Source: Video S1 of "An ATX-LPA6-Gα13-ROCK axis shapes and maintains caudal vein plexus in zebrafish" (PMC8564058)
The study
The authors make zebrafish mutants for autotaxin (ATX; genes atxa and atxb), the secreted enzyme that produces lysophosphatidic acid (LPA), and for LPA receptors and Gα13. With these and with inhibitors they test what LPA signalling does in blood vessel formation, especially in the caudal vein plexus, a network of fine interconnected veins in the tail region.

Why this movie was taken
It is the wild-type (atxb+/+) embryo, around 36 hours post fertilization, filmed for comparison with an atxb mutant in a separate movie. Single panel, a whole embryo seen from the side by transmitted light, head to the left and tail to the right. There is no fluorescent marker; colours are not a reporter. Frame interval, playback speed, total duration and scale are not stated, and no clock or scale bar is visible in the frames shown.

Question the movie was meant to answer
In a wild-type embryo at this stage, is movement of blood cells visible, where in the body, and how far along the tail does it extend?

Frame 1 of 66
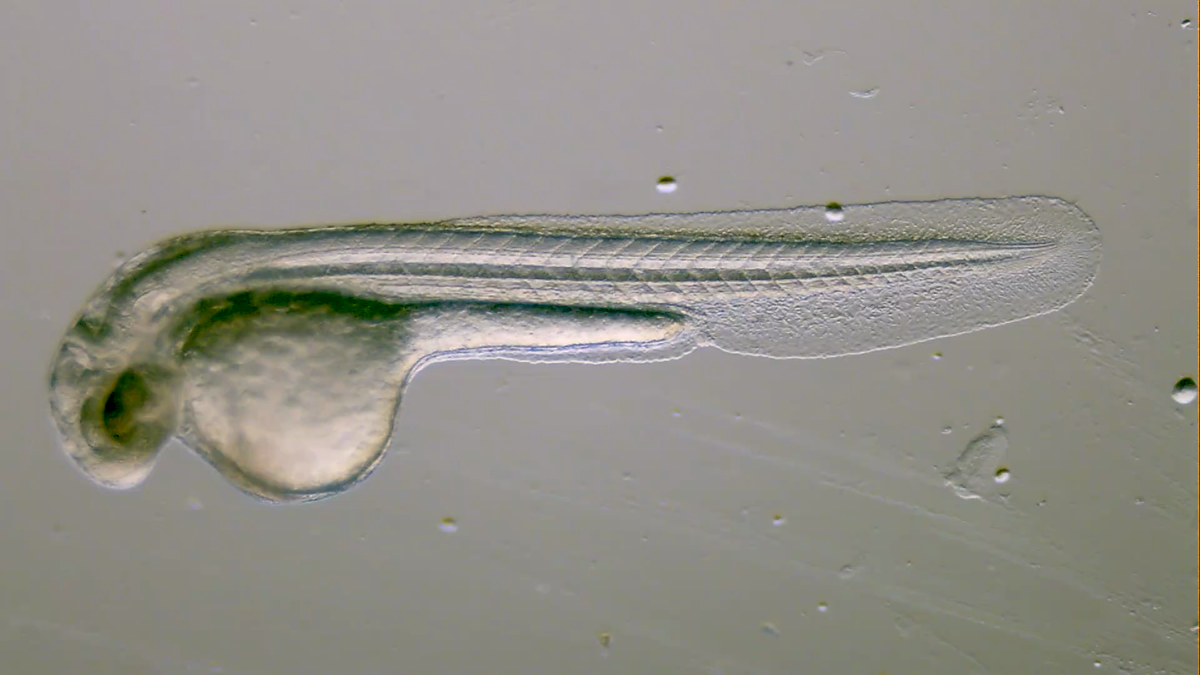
This wild-type embryo has a young, closed circulation that carries primitive red blood cells, normally beating by this stage. In zebrafish generally, the heart, tucked between head and yolk, pumps blood into the dorsal aorta beneath the notochord. Blood continues into the caudal artery, turns back in the tail, drains through the caudal vein plexus and posterior cardinal vein, and returns over the yolk to the heart. The plexus forms as endothelial cells sprout ventrally from the caudal vein and join into a network of channels. The study asks whether LPA, made by secreted autotaxin and acting through its receptors and Gα13, supports this vessel formation. This embryo, with atxb intact, sets the normal reach of blood flow.

The embryo looks healthy and suitably staged: the trunk is straight, chevron-shaped muscle segments run far down the tail, the fin fold is thin and continuous, and the retina is darkening while the yolk still supplies nutrients. No blood pool or swelling is obvious at this magnification. Without a vascular marker, vessels must be inferred from moving cells, so one still frame cannot show whether blood is flowing. The region to watch is the ventral tail just behind the yolk extension, where the plexus should lie.

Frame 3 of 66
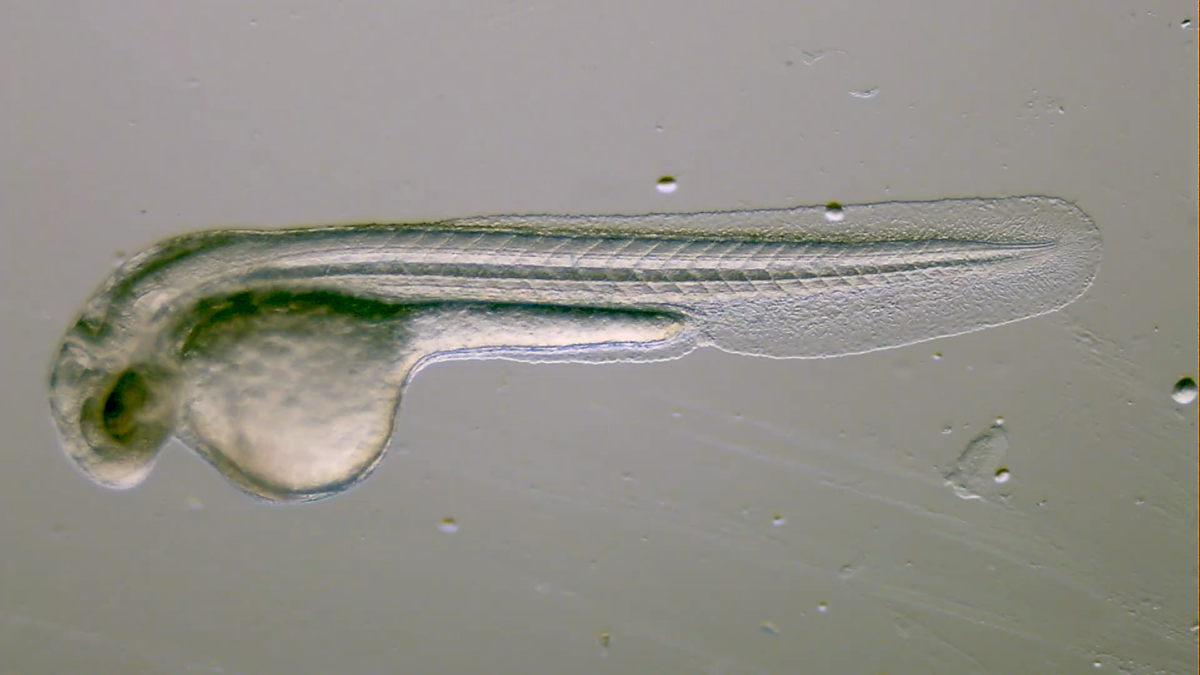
The embryo's blood is already circulating through the trunk and tail. Between these frames the tissue changes strongly along one line beneath the notochord, along a second line just below it, and in a net of channels in the ventral tail behind the yolk extension, about ten times more than in the muscle beside them. Such change, confined to vessel-shaped paths, is what streaming red cells produce: the upper line is the dorsal aorta and its continuation, the caudal artery, the lower line is the posterior cardinal vein, and the net is the caudal vein plexus.

The body itself holds still, with no muscle twitch or shift of trunk, tail or fin, so the movement belongs to the blood and not to the animal. Embryos are commonly anaesthetised for such filming, which probably applies here, though the background does not say so. The heart also moves, between the head and the front of the yolk, and quietens by frame 3. Single red cells are hard to pick out by eye at this magnification, because they have the same grain as the tissue around them.

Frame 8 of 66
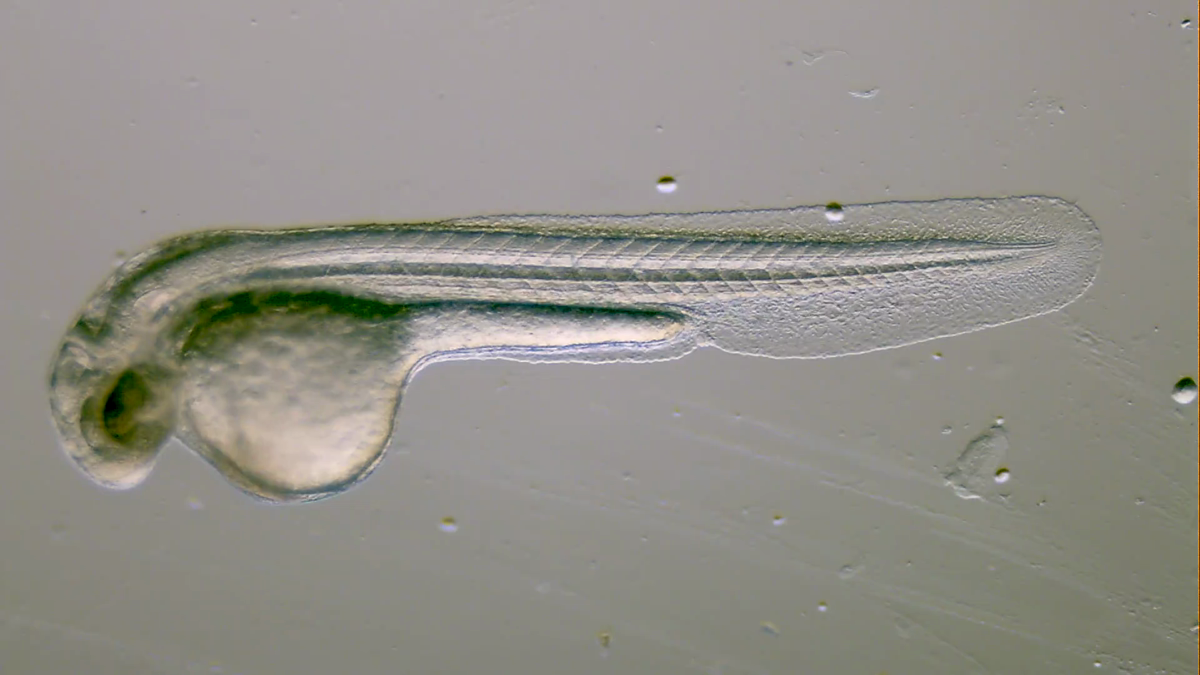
The heart passes from rest into a new beat while the blood it last ejected slows in the artery. The heart is nearly still around frames 4–5, then its yolk-facing end, where returning blood enters, starts to move in frames 7–8. In the aorta the red cells first pass too fast to follow, then from about frame 6 they can be tracked toward the tail at roughly 0.4–0.5% of body length per frame. That is how a pulsed artery behaves: cells surge with each ejection and coast between beats.

In the ventral tail, cells run the other way, toward the head, through the plexus channels. So blood is reaching the plexus and draining from it. The mottling over the middle of the yolk changes hardly more than the bloodless yolk extension, so those patches are not evidence of flow; returning blood there cannot be resolved.

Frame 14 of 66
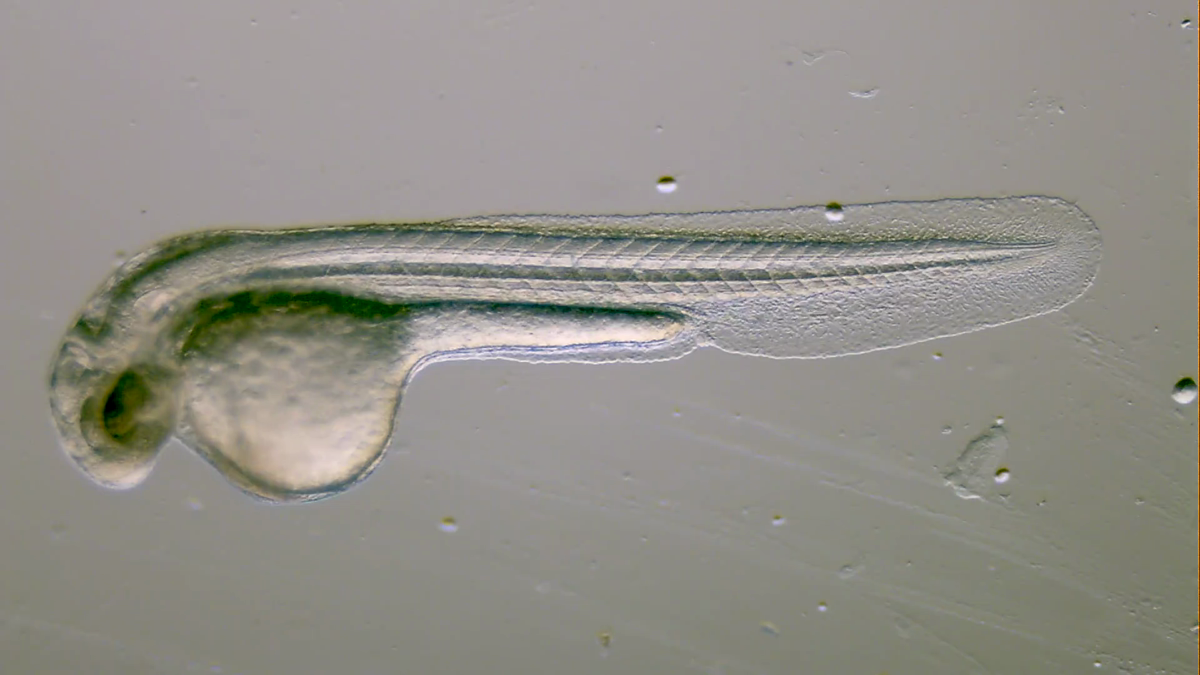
The heart completes a beat and drives a fresh surge into the aorta. Movement starts at its yolk-facing end and reaches the head-facing end about three frames later, with dark folding there in frames 10–12, as expected when contraction travels from the venous end to the outflow. Meanwhile the red cells in the aorta coast almost to a stop, to about 0.1% of body length per frame by frames 11–12. At about frame 13 their grain abruptly smears out, so they are again passing too fast to follow. The surge follows the heart's movement closely, which points to ejection as its cause.

The plexus and posterior cardinal vein keep moving headward throughout, including when the artery is slowest. The small patches in the yolk come and go without advancing and show no clear link to the beat, so they are better read as fixed yolk texture with image flicker than as crossing red cells.

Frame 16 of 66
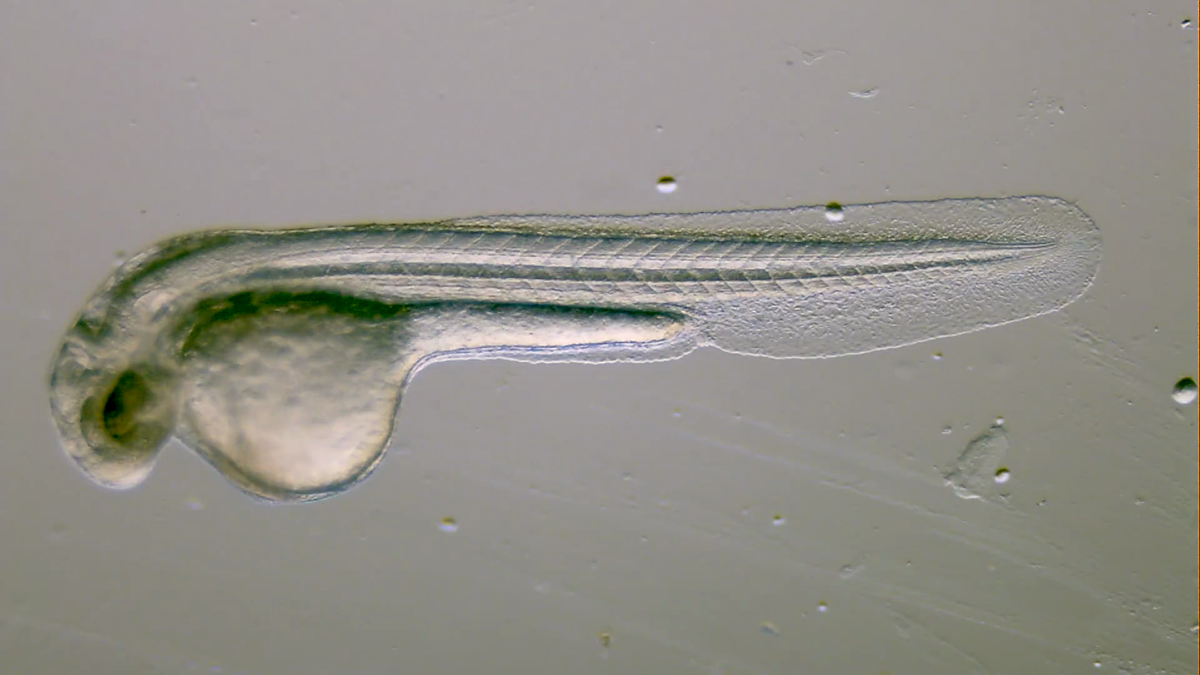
The plexus stays perfused through a general softening of the picture. The whole fin fold and empty medium soften between these frames, which is an image-quality change, but the ventral tail channels change about ten times more than the fin fold does. Red cells are therefore still passing, while the artery above is in its fast phase.

The plexus is broader than a thin strip under the muscle. Just behind the yolk extension its moving channels fill more than half the depth between the ventral edge of the muscle and the fin margin, so much of the stippled tissue there is plexus packed with blood cells. Only the ventral margin of the fin fold and the part beyond the end of the circulation stay still. In zebrafish generally, sprouts growing ventrally from the vein build this depth, and a primitive plexus is present by 32–36 hours (PMC10706262).

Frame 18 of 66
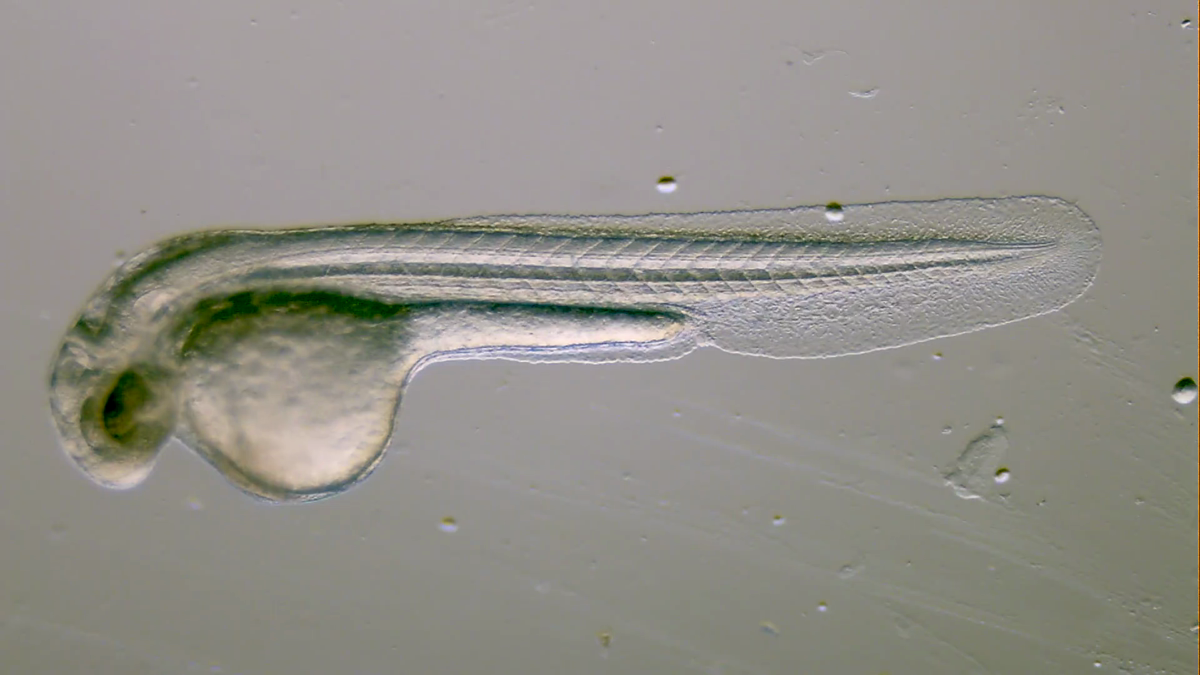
The heart rests while the blood keeps moving. Over these frames the heart shows its least activity of the cycle, yet red cells still run tailward in the aorta, slow enough by frames 17–18 to be tracked at about 0.5% of body length per frame, and headward in the posterior cardinal vein and plexus. An artery that carries cells onward after ejection ends is coasting on the push and probably on the recoil of its stretched wall, although this movie does not measure the wall.

In the ventral tail, the grain that had softened is crisper again, which is image quality, but the channels within it also change far more than the fin fold around them. The yolk's small dark patches differ slightly without moving in any direction, so the sheet of returning red cells known from other zebrafish work at this age cannot be recognised here.

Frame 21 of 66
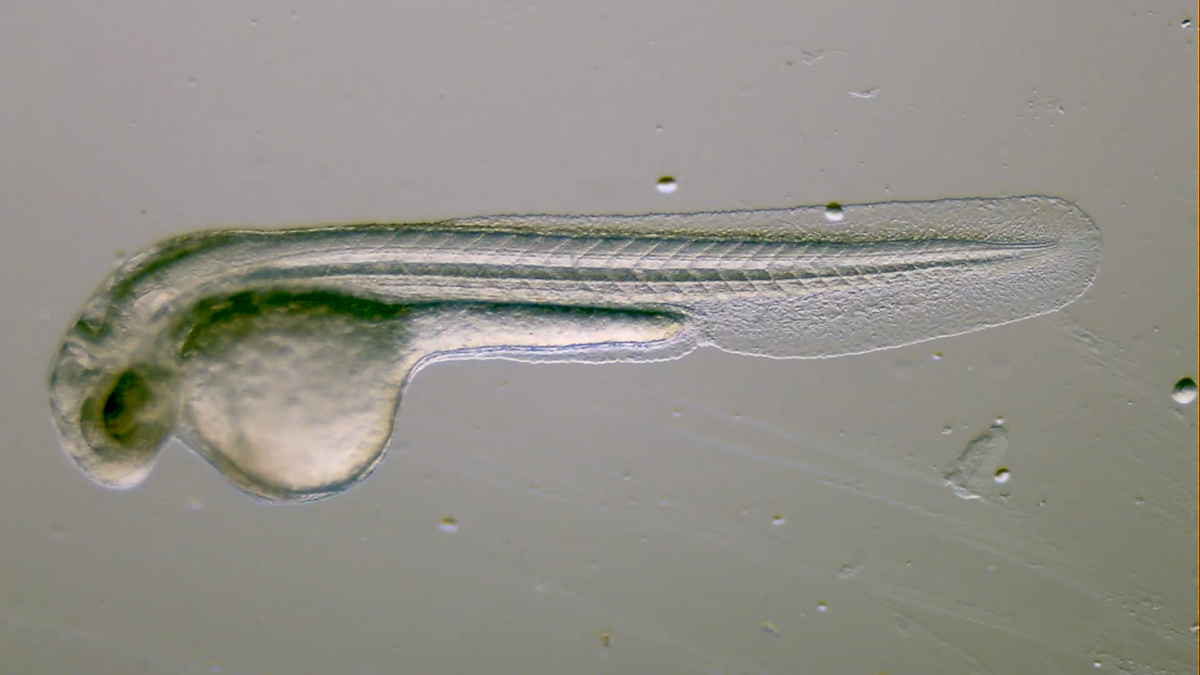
The trunk shows two opposite streams lying one above the other. Beneath the notochord, red cells in the dorsal aorta move toward the tail and slow steadily, from about 0.3–0.4% to 0.2% of body length per frame. Just ventral to them, cells in the posterior cardinal vein travel toward the head, at about 0.5% of body length per frame for those that can be followed. The coasting artery is therefore briefly slower than the vein. This pairing is the expected closed loop, out along the artery and home along the vein.

The yolk-facing end of the heart starts moving again from about frame 19, so the next beat has begun. The yolk adds nothing: its patches and the streak near its front stay in place. The dark band along the top of the yolk also keeps its shape and probably comes from thick, light-bending yolk and overlying tissue, not pooled blood.

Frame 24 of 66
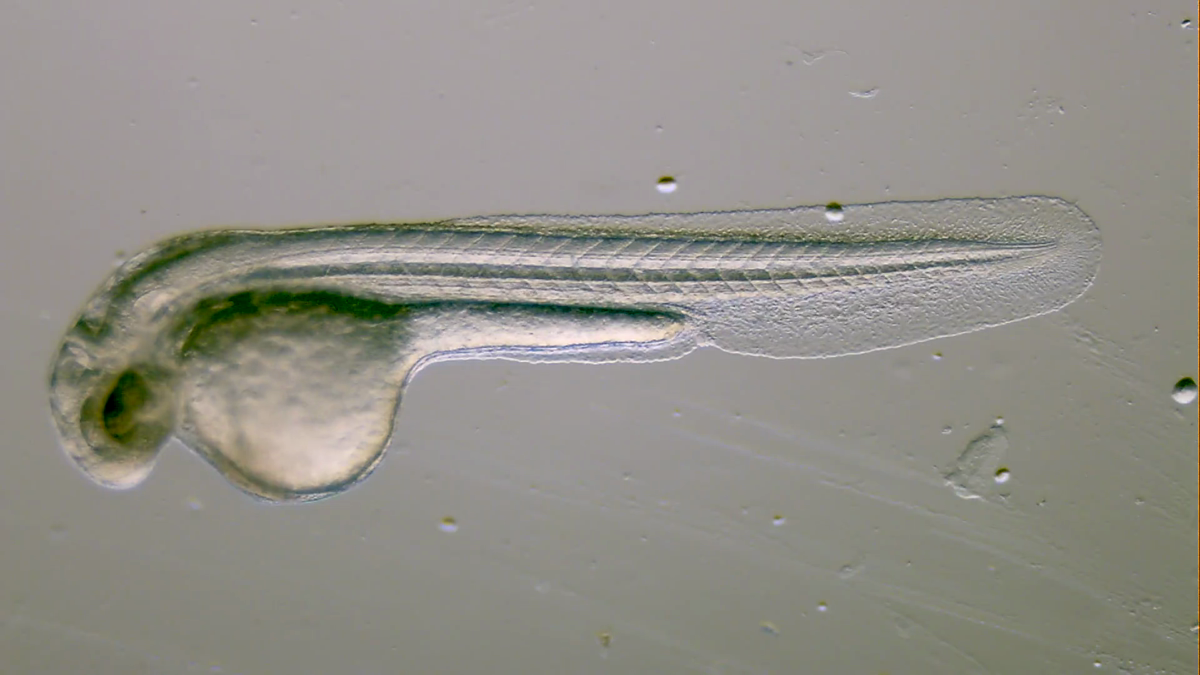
The heart finishes another beat, and the artery repeats its cycle of coasting and surging. Dark folding returns at the head-facing end of the heart in frames 22–24. The aortic red cells slow to about 0.1% of body length per frame by frame 22, and by about frame 24 they again begin to move too fast to follow. The previous surge began about twelve frames earlier, so this is a regular rhythm and not image flicker, and the same period is present in the heart and the aorta.

The plexus does not stop when the artery nearly does: its channels keep carrying cells headward. In a branching bed with many parallel paths, each arterial push is shared out and damped, which probably explains the smoother venous flow. The yolk mottling and the streak near its front stay put and do not join the rhythm.

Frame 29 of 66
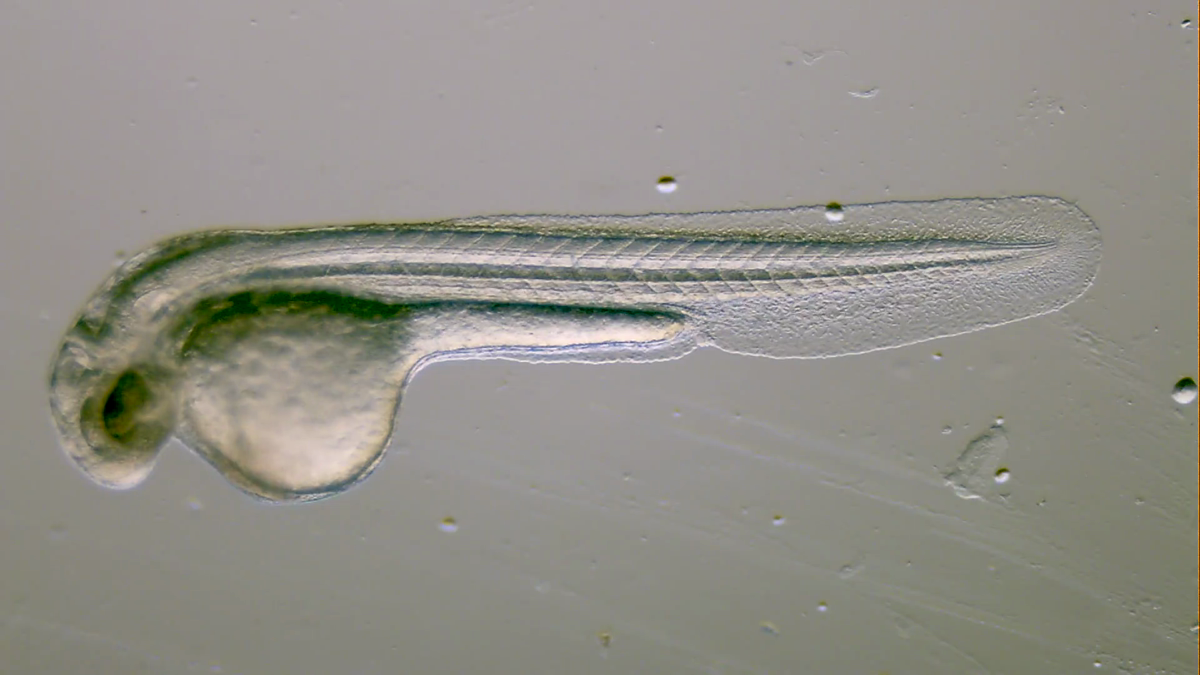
The artery is in its fast phase while the heart falls quiet. In frames 25–28 the grain of the aorta is smeared along the whole trunk, because its red cells move too far between frames to be matched, and heart activity dwindles to its minimum by frames 28–29. In the plexus the same cells can be followed as short steps headward, about 0.3% of body length per frame, and the beat is not clear there. Passage through the tail has thus turned a strongly pulsed stream into a fairly even one.

The space between head and yolk stays narrow, with no swollen pericardium around the heart. In zebrafish, failing hearts and blocked circulation often lead to fluid build-up there, so its absence fits the working circulation seen here. The support is modest, because such swelling often appears later than this stage.

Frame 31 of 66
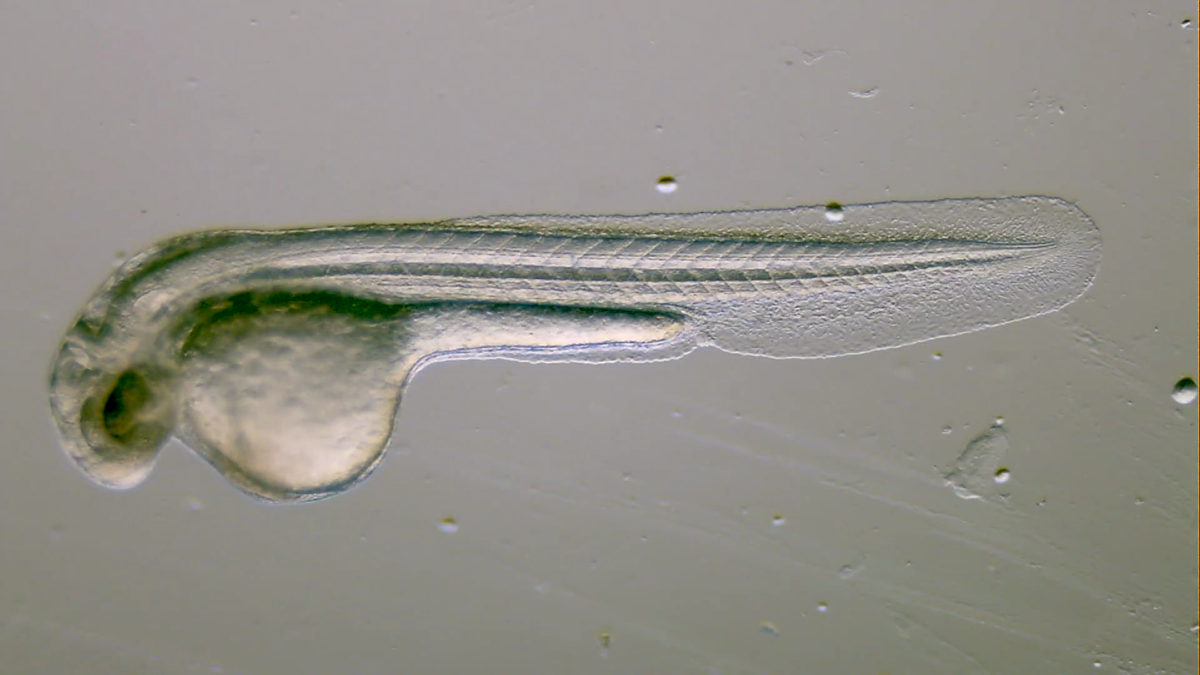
Blood bound for the tail and blood coming back from it pass each other in the strip above the yolk extension. By frames 29–31 the aortic red cells have slowed enough to be tracked again, moving tailward at about 0.4–0.5% of body length per frame, while just below them the posterior cardinal vein carries cells headward. The fine lengthwise lines nearby stay fixed and are probably edges of kidney ducts, developing gut or muscle, but the two bands between them are moving blood.

The yolk mottling and yolk-extension grain look slightly crisper at the end, and specks in the medium sharpen too, so that change is image quality. The vascular bands stand out from it because they change about ten times more than the muscle on average through the movie and keep the same course before and after. Flow in the trunk is therefore established, and it continues into the tail.

